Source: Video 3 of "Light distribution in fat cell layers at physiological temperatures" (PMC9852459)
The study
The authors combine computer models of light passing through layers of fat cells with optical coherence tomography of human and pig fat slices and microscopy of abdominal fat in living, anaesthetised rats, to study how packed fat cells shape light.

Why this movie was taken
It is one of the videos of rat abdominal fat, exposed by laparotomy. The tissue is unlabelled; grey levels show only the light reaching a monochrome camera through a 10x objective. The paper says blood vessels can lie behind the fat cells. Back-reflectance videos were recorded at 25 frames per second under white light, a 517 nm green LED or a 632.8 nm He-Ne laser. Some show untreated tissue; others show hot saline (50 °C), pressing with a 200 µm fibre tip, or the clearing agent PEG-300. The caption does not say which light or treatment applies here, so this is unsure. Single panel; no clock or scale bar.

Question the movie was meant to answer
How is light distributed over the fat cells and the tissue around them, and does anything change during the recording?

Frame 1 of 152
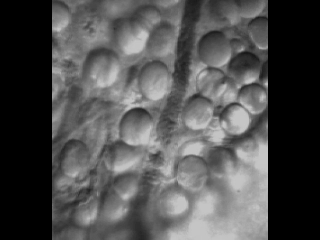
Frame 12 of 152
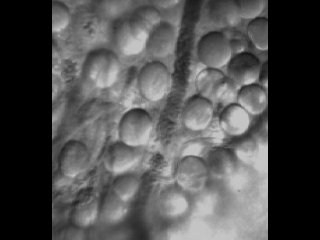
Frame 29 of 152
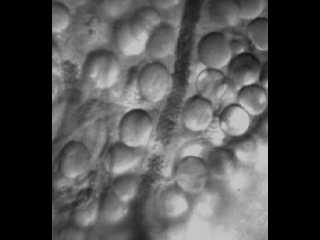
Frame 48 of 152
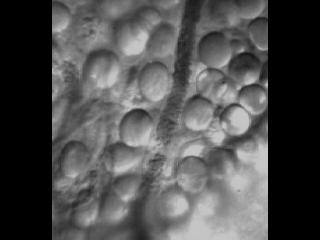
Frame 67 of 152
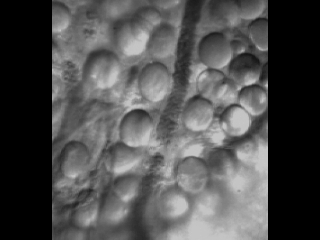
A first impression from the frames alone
Red cells circulate in place in a closed vessel end. The clump changes outline in every sample yet stays put, and the tracked notes give about one clockwise turn in 1.3 s. Recirculation in a side pocket driven by a passing stream is established fluid physics, but a sustained one in a fat microvessel is seldom pictured and would hold blood and its mediators locally. That a side channel from the lower-right adipocyte drives it is inference.

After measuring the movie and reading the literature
Blood swirls beside a gap in a venule
In the fat of one living rat, a dark pocket of what is probably blood, just past a pale gap in a small vessel, turns steadily clockwise about once every 1.5 seconds, while the vessel above the gap looks still and blood below it streams away.

Two things were not shown: that the same cells go round, and that the vessel end is closed. Texture could not be followed beyond about a third of a turn in any of 12 seed groups, and there is no depth or dye recording. What survives is narrower: in one pocket of one vessel, blood-like dark material rotates steadily.

A dark vessel runs down the field, is broken by a pale gap, and resumes below. Just under the gap is a rounded dark pocket. After removal of repeated frames and drift, angle-time plots show streaks running one way throughout. Ring correlation gives about 225-250 degrees per second, a turn in about 1.5 s, clockwise in 12 of 12 time windows. Velocimetry is clockwise at every ring point at 9 of 9 radii, and at the 7-pixel ring in 3 of 3 thirds; none of 5 frame shuffles reproduces this. The rotation score is 0.97 here and at most 0.44 in the 5 other movies opened, none of which shows a vessel end.

Above the gap the grain is nearly as persistent as a fat cell's, and the gap barely changes. Below, blood runs down-left at about 16 pixels per frame. A thin moving channel curves round the lower-right fat cell to just below the pocket. The likeliest reading, about 65%, is an eddy in the stump of a stopped vessel fed from the side. A stream crossing the mouth leftward would give the clockwise sense seen, but its direction could not be measured, so the drive is untested.

Several measurements count against this reading. Mean radial velocity is inward at all 9 radii, so model tracers stay partly because they spiral in. With the texture loss, this allows cells to leave the plane, as in a vessel turning into depth (about 28%). The two methods disagree on whether the core turns faster. A second place in the movie scored 0.71 for rotation and was not followed up, although the left vessel top showed ordinary through-flow. The still grain above might be overlying tissue.

The paper concerns optics; the passages read, Figures 1 and 8 and the supplement text read do not mention it. The nearest opened work computes stagnant blood in a large vein stump. Eddies in cavities are established physics, so this is a new case of a known kind, of uncertain treatment. Faster recording with a plasma dye and a depth stack would decide.

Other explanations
1. Swirl in a vessel that turns into or out of depth, with ordinary inlet and outlet: about 28%. For: inward radial velocity at 9 of 9 radii, texture loss, no depth data. Against: radial part is small beside the tangential (0.05-0.20 against 0.46-1.46 px/frame); another dark vessel top at left (x 70, y 75) shows through-flow, 3.25 px/frame down, no net rotation at 3 test centres. That is one comparison only, and a nearby place (x 65, y 103) scored 0.71 for rotation, unexplained.
2. Rigid rotating clot or aggregate: about 4%. Against: outline and texture change within 5-10 frames. For: ring-correlation speed is nearly the same at all radii.
3. Straight pass-through in the image plane: under 2%; opposite sides of the pocket move oppositely.
4. Drift, repeated frames, compression or lighting: about 1%; static controls, shuffles and registration.
A venous valve pocket could be the geometry within the main explanation; no leaflets were seen and it was not tested.

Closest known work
Nearest opened: PMC10587221 (abstract and introduction passages), computed stagnant flow and thrombus in the human pulmonary vein stump. Same: a dead-end vein holding blood. Different: large vessel, simulation, no cell-level eddy. Left as new: direct video of sustained rotation at a small-vessel gap in living fat.
Seen in search results only, not opened: PMC5511268 (simulated vortex-like flow between red cells in capillaries; different cause) and PMC11356079 (clotting in bifurcating microchannels; in vitro), a check. PMC1324794 was tried from memory and is not in the collection. Ten title-and-abstract searches found no direct precedent; two more were refused. Absence from this search is weak evidence. Eddies in cavities, behind valves and beside obstructions are general established knowledge.

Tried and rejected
Return of the same texture after a full turn: not found. Direction of flow in the side channel: not resolved. Left vessel top as a second vortex: through-flow at the 3 centres tested; the 0.71 detector site at x 65, y 103 remains unchecked. Physical speeds not given: no scale bar, and the movie is resized.

